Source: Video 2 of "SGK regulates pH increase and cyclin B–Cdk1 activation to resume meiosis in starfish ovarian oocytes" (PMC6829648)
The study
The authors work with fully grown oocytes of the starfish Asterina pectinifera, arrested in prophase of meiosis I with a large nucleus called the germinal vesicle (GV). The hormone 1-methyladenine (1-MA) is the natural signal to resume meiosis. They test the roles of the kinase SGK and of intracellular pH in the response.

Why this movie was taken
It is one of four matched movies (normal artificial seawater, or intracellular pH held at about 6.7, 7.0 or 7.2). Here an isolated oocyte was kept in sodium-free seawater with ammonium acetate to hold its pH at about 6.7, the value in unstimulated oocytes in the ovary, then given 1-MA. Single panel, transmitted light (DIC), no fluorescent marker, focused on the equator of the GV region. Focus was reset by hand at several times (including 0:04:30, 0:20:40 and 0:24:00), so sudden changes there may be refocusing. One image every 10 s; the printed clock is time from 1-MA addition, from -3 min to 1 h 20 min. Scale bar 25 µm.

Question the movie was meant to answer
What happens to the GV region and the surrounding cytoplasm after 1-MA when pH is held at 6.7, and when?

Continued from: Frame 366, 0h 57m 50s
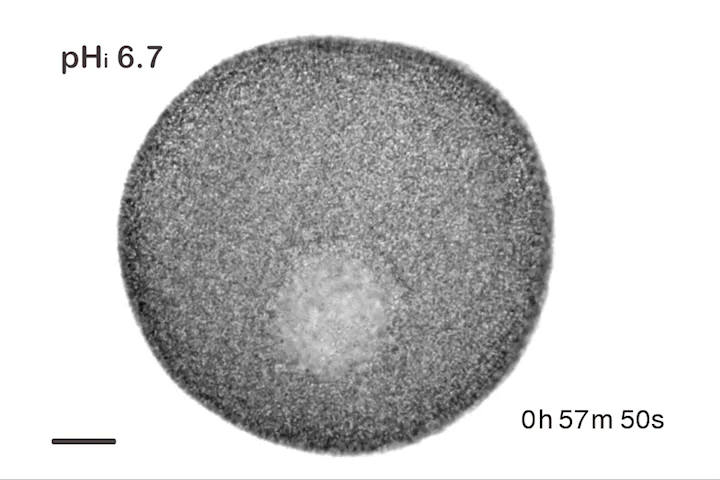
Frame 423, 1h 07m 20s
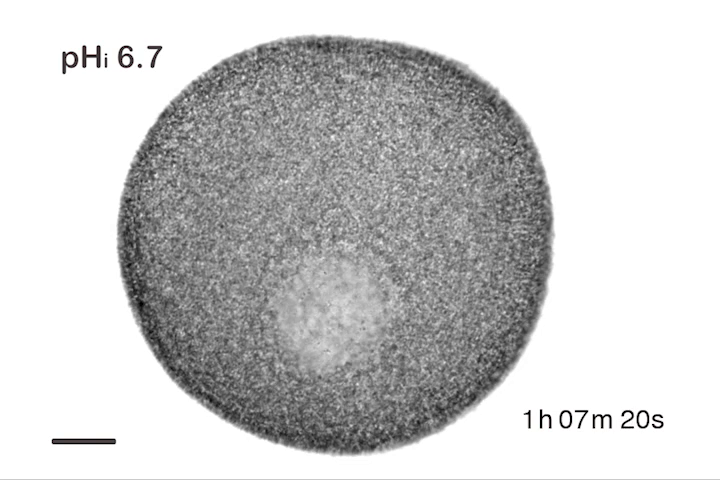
The nuclear contents remain almost stalled at pH 6.7: 67 min after 1-MA they still form one cohesive clear mass, with no yolk front advancing into it. Over 9.5 min the mass narrows at most slightly, from about 46 to 44 µm, stays about 47–50 µm along its axis toward the nearby cortex, and keeps a gap of about 32 µm. So small a change could be slow peripheral mixing or focal drift. The cell outline holds and the cytoplasm shows no directed streaming.

The short dark strands outside the margin are no longer distinct, so they were probably transient granule alignments or lay in another plane, which weakens their reading as envelope remnants. A few dark specks are visible again inside the mass, without gathering toward the cortex.

No bulge appears on the nearby cortex. That is the expected outcome at this pH rather than a matter of timing: in other work, spindle formation is blocked at pH 6.7, and even at pH 6.9 oocytes wait in metaphase I until pH rises (PMC7072822). A single plane could still miss a small bulge. Passive mixing is evidently very slow here, probably because nucleoplasmic cohesion or residual barriers persist without active stirring.

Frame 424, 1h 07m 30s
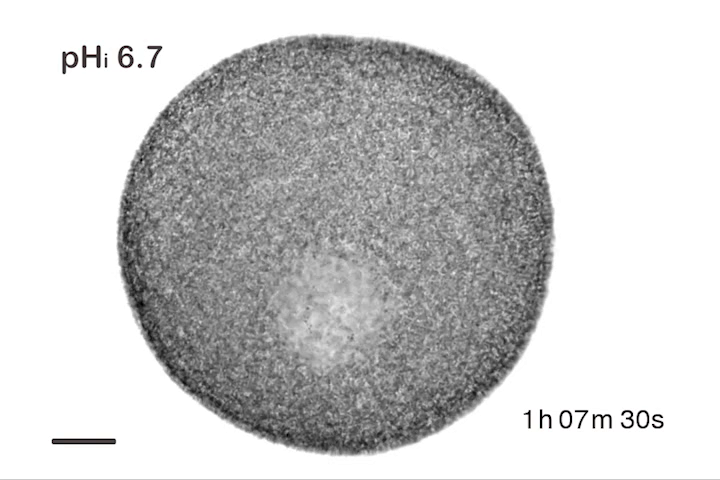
The oocyte probably has not changed in these 10 s: its nuclear contents remain one cohesive clear mass, about 45 µm across and in the same place, with bulk yolk still excluded. Granule texture alters through the whole cytoplasm and cortex at once while the cell outline holds, which points to a new focal plane, not sudden mixing.

In this plane the mass has a more graded, ragged edge and coarser pale blotches. Because mottling has appeared at several focal settings, the nucleoplasm itself is probably uneven, perhaps partly condensed or interleaved with membrane, although granules above or below could add to it. A different small cluster of dark specks appears, so such particles probably lie at several depths. They may be nucleolar or envelope fragments, or a few granules that have entered.

The nearby cortex still shows no polar-body bulge. At pH 6.7, loss of a clear envelope edge still has not led to dispersal of the nuclear contents.

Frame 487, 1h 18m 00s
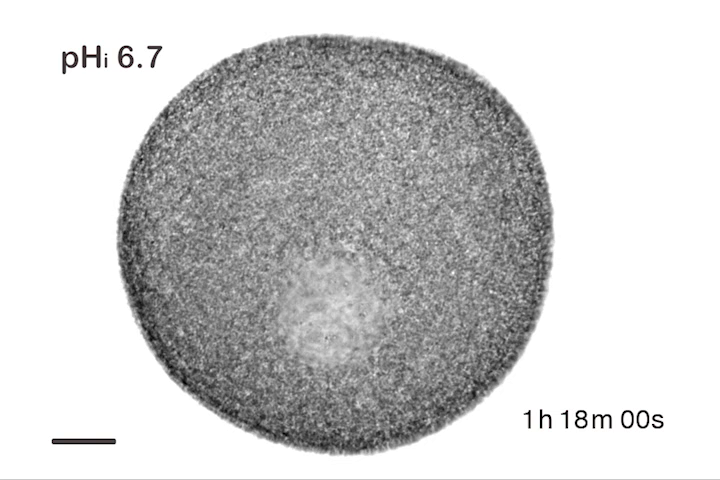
The nuclear contents remain almost stalled at pH 6.7: 78 min after 1-MA they still form one clear mass, with no yolk front crossing it. The mass narrows slightly at most, from about 44 to 42 µm, without an abrupt step, and its margin stays ragged. This fits slow erosion as yolk granules interdigitate at the edge, but slight compaction or focal drift could look similar.

The mass stays about 33–35 µm from the nearby cortex. The pale mottling softens, and a few dark specks persist without multiplying or gathering toward that cortex. The cytoplasm shows no directed streaming, the cell outline holds, and no polar-body bulge appears.

The smooth envelope edge was lost early, at about 20 min, yet nearly an hour later contents have neither dispersed nor moved. This fits other work in which Cdk1 is activated at a clamped pH of 6.7 but chromosome transport and spindle formation are blocked (PMC7072822). DIC shows neither chromosomes nor actin, so which step fails in this oocyte remains inference.

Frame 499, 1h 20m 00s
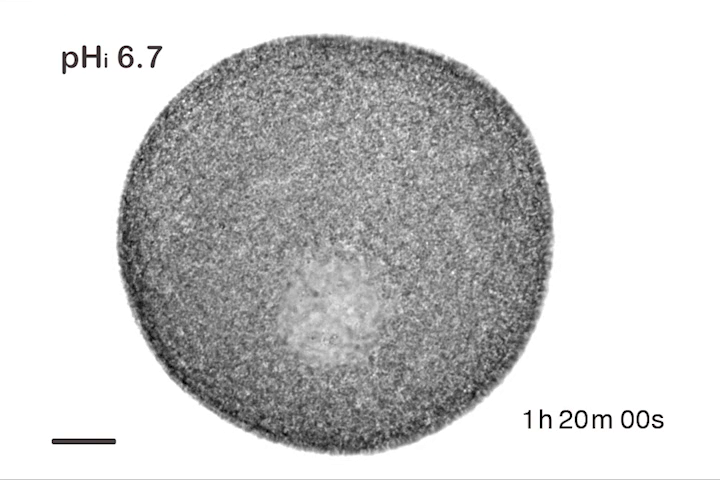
The nuclear contents end the recording as a cohesive clear mass at pH 6.7. Over the last 2 min it stays about 42 µm across, its ragged margin lies about 34 µm from the nearby cortex, and no yolk front advances. Dark specks inside flicker in position and contrast without gathering, as small particles jostling or moving through focus would. The cytoplasm shows no streaming and no polar-body bulge appears by 80 min.

"Stalled" in earlier notes understates the cumulative change: the clear cross-section is now only about a third of its size before hormone. Much of that loss came as the envelope gave way, and the mass has been a little smaller at nearly every later return to focus, so most of it is probably real, through slow mixing at the periphery, compaction, or both.

So 1-MA still leads to loss of the smooth GV edge at this pH, presumably through Cdk1, while dispersal remains incomplete an hour later. By contrast, the matched oocyte in normal seawater had lost its clear region by about 33 min, and those at pH 7.2 and 7.0 became granular throughout at about 35–45 min. With one oocyte each, this supports low pH as the cause of slow mixing. Impaired actin or spindle function is a guess here, since neither is visible.

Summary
The starfish oocyte begins in prophase arrest, its GV envelope sealing clear nucleoplasm and one nucleolus away from yolky cytoplasm. In other work, 1-MA acts through PI3K and SGK to switch on cyclin B–Cdk1, which disassembles that envelope, while SGK also raises pH (PMC7072822). Here the rise was blocked at about 6.7.

The GV stayed nearly unchanged until about 10 min, then widened and flattened while still sealed, as the cell changed shape. Its envelope buckled at about 18.5 min, its margin turned fuzzy within two minutes and was ragged from 20:40, and the clear region shrank from about 72 to 60 µm, probably marking envelope rupture. The nucleolus outlasted the envelope: a 13 µm ring at 20:40 dwindled to a remnant of about 7 µm at 33–42 min and was not seen afterwards. The contents then stayed together as a mottled clear mass, about 55 µm across at 33 min, 47 µm at 57 min and 42 µm at 80 min. No rapid yolk invasion, streaming or polar-body bulge appeared. Kinase activity, actin and chromosomes were not visible.

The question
At pH 6.7, the smooth GV boundary is lost between about 18:30 and 20:40 (compare -3:00 with 20:40), so 1-MA can start GV breakdown without a pH rise. This is near the usual 18–22 min (PMC5004895), though the matched oocytes gave way sooner, at about 14 min in normal seawater and 13–16 min at pH 7.2 and 7.0. Mixing with cytoplasm is slow and incomplete: the clear region persists at 33:30 and 56:40, and still at 1:20:00 with roughly a third of its original cross-section. Surrounding cytoplasm stays granular, without visible directed flow after 24 min.

The matched oocytes point to pH as the cause. All four first collapse to a cohesive clear mass as the envelope goes, but yolk granules then fill it by about 33 min in normal seawater, and its interior becomes granular at about 35–40 min at pH 7.2 and 40–45 min at pH 7.0. At 6.7 the interior stays smoother than cytoplasm to 80 min. So low pH spares envelope loss and impairs granule invasion, with the caveat of one oocyte per condition. Manual refocusing makes sizes approximate, and DIC cannot show when the envelope became permeable.

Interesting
1. The nuclear contents exclude yolk for about an hour after the smooth margin is lost, long after the higher-pH oocytes have been invaded. The nucleoplasm may be gel-like, or envelope or lamina may remain. The persistence is clear, its cause uncertain. Inject labelled dextrans of several sizes, and image lamin and membrane markers; raising pH mid-recording would test reversibility.

2. The clear mass never moves toward the presumed animal cortex: the gap grows from about 21 to 33 µm around envelope loss, then stays steady. In other work at pH 6.7 the actin shell that fragments the envelope still forms, but chromosome transport and spindle formation are blocked (PMC7072822). Failure of the contractile actin network would therefore fit, but confidence that it explains the slow yolk entry is low, since DIC shows neither actin nor chromosomes. Image both in 3D, with and without actin inhibitors, at each pH.

3. The GV flattens while still sealed, at 10–15 min, and the cell rounds up again by 24 min. Cell softening or cortical tension may precede envelope breakdown even at low pH. Confidence is moderate for the deformation, low for its cause, because rolling or the neighbouring cell, which is nearest at about 18–21 min, could contribute. Measure stiffness and myosin activity in isolated single oocytes, with a no-hormone control.

